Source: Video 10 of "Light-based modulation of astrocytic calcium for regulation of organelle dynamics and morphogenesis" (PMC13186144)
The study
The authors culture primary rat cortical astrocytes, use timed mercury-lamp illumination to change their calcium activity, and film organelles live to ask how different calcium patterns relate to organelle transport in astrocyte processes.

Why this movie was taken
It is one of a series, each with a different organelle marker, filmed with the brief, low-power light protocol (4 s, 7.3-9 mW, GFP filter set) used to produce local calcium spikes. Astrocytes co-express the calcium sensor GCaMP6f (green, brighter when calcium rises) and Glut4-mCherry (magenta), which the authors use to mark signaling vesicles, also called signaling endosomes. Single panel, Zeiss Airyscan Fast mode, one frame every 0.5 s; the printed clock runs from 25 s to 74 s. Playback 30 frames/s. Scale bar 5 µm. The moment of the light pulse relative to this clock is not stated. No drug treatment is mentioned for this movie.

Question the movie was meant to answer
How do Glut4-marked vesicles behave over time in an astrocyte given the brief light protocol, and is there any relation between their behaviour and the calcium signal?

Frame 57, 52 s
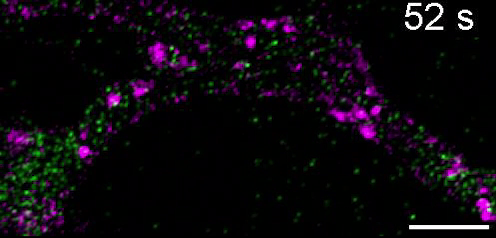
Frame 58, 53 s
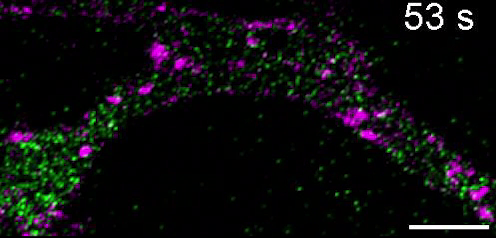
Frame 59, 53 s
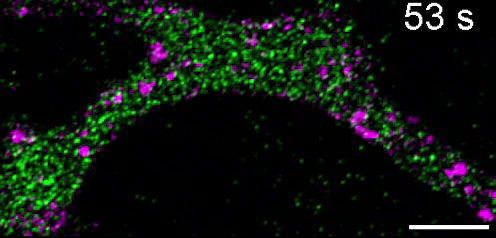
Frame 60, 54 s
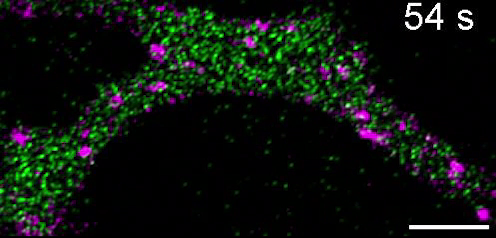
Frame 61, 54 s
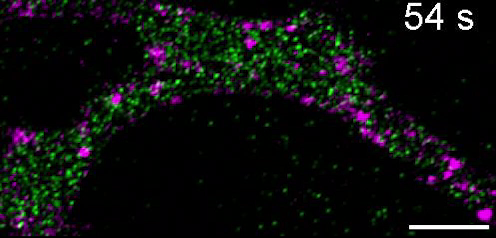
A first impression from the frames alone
The second calcium rise starts at both visible ends and converges, although the first swept one way through the same process. Seen: at 52 s GCaMP6f is raised in the broad region and the far descending arm while the junction between them is still near rest. By 53-54 s the junction and inner descending arm are filled. In the first rise (31-33 s) the far descending arm lit last. Inference: the far arm may hold a second release site that became ready after about 21 s. Alternatives are a wave circling back through unseen parts of the cell or arriving from a neighbour, or a stimulus reaching both ends. If one cell can reverse the calcium direction in the same branch, 'local' and 'propagating' events in this protocol may not be separate classes.

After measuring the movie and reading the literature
Second calcium rise enters from both ends
In one astrocyte branch the first calcium rise swept from left to right, but about 21 seconds later a second rise appeared at both ends of the visible stretch about a third of a second apart and filled the middle last.

What cannot be settled comes first: both calcium fronts enter at the edges of the crop, so their origins are unseen, and convergence occurred in one event of one cell and in none of seven process-wide events measured in three other movies.

Astrocyte calcium signals start at favoured spots and spread along processes. I measured GCaMP along a 36 µm path from the broad left region, over the junction, to the end of the right arm. The first rise is a one-way sweep; the far arm follows the junction by 0.56 s. In the second, at 52 s, the broad region and the last few micrometres of the far arm are at dF/F 2 to 3 while the junction is at rest. The junction stays low for one more frame and fills at frame 59. The far arm leads the junction by 0.90 s and the broad region leads it by 0.57 s. The difference is about seven times the resting noise. Both ends lie low in the image, so a slow scan could have mimicked convergence, but allowing a full 0.5 s of skew either way leaves the reversal intact. The middle of the path fills almost together, so a meeting point is not resolved at two frames per second.

Other movies show that reversal is not special to this cell, but support is thin. Video 7 reverses clearly: the right end leads in its first event and the left end leads by 0.40 s in its second. Video 9 looks similar, but its interval includes zero. In Video 11's main event the middle slightly leads both ends, the opposite pattern. In the whole cell of Video 1, distant tips fire separately and sometimes together, at rest and after light.

Two hotspots in one cell are the best explanation, at about even odds. One hidden origin with two routes, or a neighbouring cell, remains possible, since the ends differ by only 0.3 s. The idea of a site becoming ready after 21 s cannot be tested with two events. The suggestion that this blurs the paper's event classes does not follow: those classes are local and global, named by light protocol.

The paper describes hotspots and says global waves begin with multifocal spikes. Fig. 3L plots both rises without positions. Inward and outward spread in single astrocytes is published (PMC11649242). What remains is one well-measured example of a known kind. A faster whole-cell film would decide the origin.

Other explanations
1. One out-of-field origin reaching both ends by two routes: about 0.3. For: near-simultaneous arrival; the Video 1 cell has branches enclosing a gap. Against: in rise 1 the far arm lit last, after the junction, so no faster second route showed itself. Untested: needs the whole cell.

2. A neighbouring cell triggering the far arm: about 0.12. Untested; the dim area below the arch showed no clear rise.

3. A common stimulus to both ends (lamp, ATP): about 0.05. Lamp time not stated; a field-wide stimulus should not leave the junction near rest for about 1 s.

4. Scan skew, bleed-through, noise or splicing: under 0.02.

The first reader's 'second site became ready after 21 s' is a sub-case of the best explanation and cannot be tested with two events.

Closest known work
Nearest, opened: PMC11649242. In vivo, astrocyte events start in several domains of the arborization, run inward to the soma, and run outward after a surge. Same: one cell carries calcium in both directions and many domains can feed one event. Differs: sensory stimulation and averaged delays, not two fronts in one branch.

PMC13186144 (source): same cells, hotspots, multifocal onset before global waves; no convergence or reversal described.

PMC11089000 (opened): inward propagation dominates average delay maps, with heterogeneity and local activity.

PMC11062919 (opened): propagative events with direction inside single astrocytes.

PMC9856934 (opened): cultured astrocyte waves; passages found do not treat opposing fronts.

What is left as new: one example, in one branch, of a low-power-protocol event entering from both ends after an earlier one-way event.

From memory, not tested: 1990s work on several wave initiation loci and colliding fronts in single cultured astrocytes (Yagodin and colleagues); searches did not return it.

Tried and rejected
Raster skew, duplicate frames, noise and magenta bleed-through as causes: rejected. Rise in the dim area below the arch: none clear. Counting simultaneous foci in Video 1 by fixed threshold: 349 of 500 frames had two or more, too permissive, dropped; I rely on the kymograph in a check, which has no statistics. Video 8: frames doubled and drawn arrows in the mask, so its apparent two-peaked second event was not used. Reversal in Video 9, which I first counted as a repeat: interval includes zero, withdrawn to suggestive; its third event barely reaches the left end (Z 2). Video 7's third event gives no usable left-right lag. The claim that 'local' and 'propagating' may not be separate classes is not supported: the paper's classes are local and global, named by light protocol, and one crop does not show whole-cell extent.

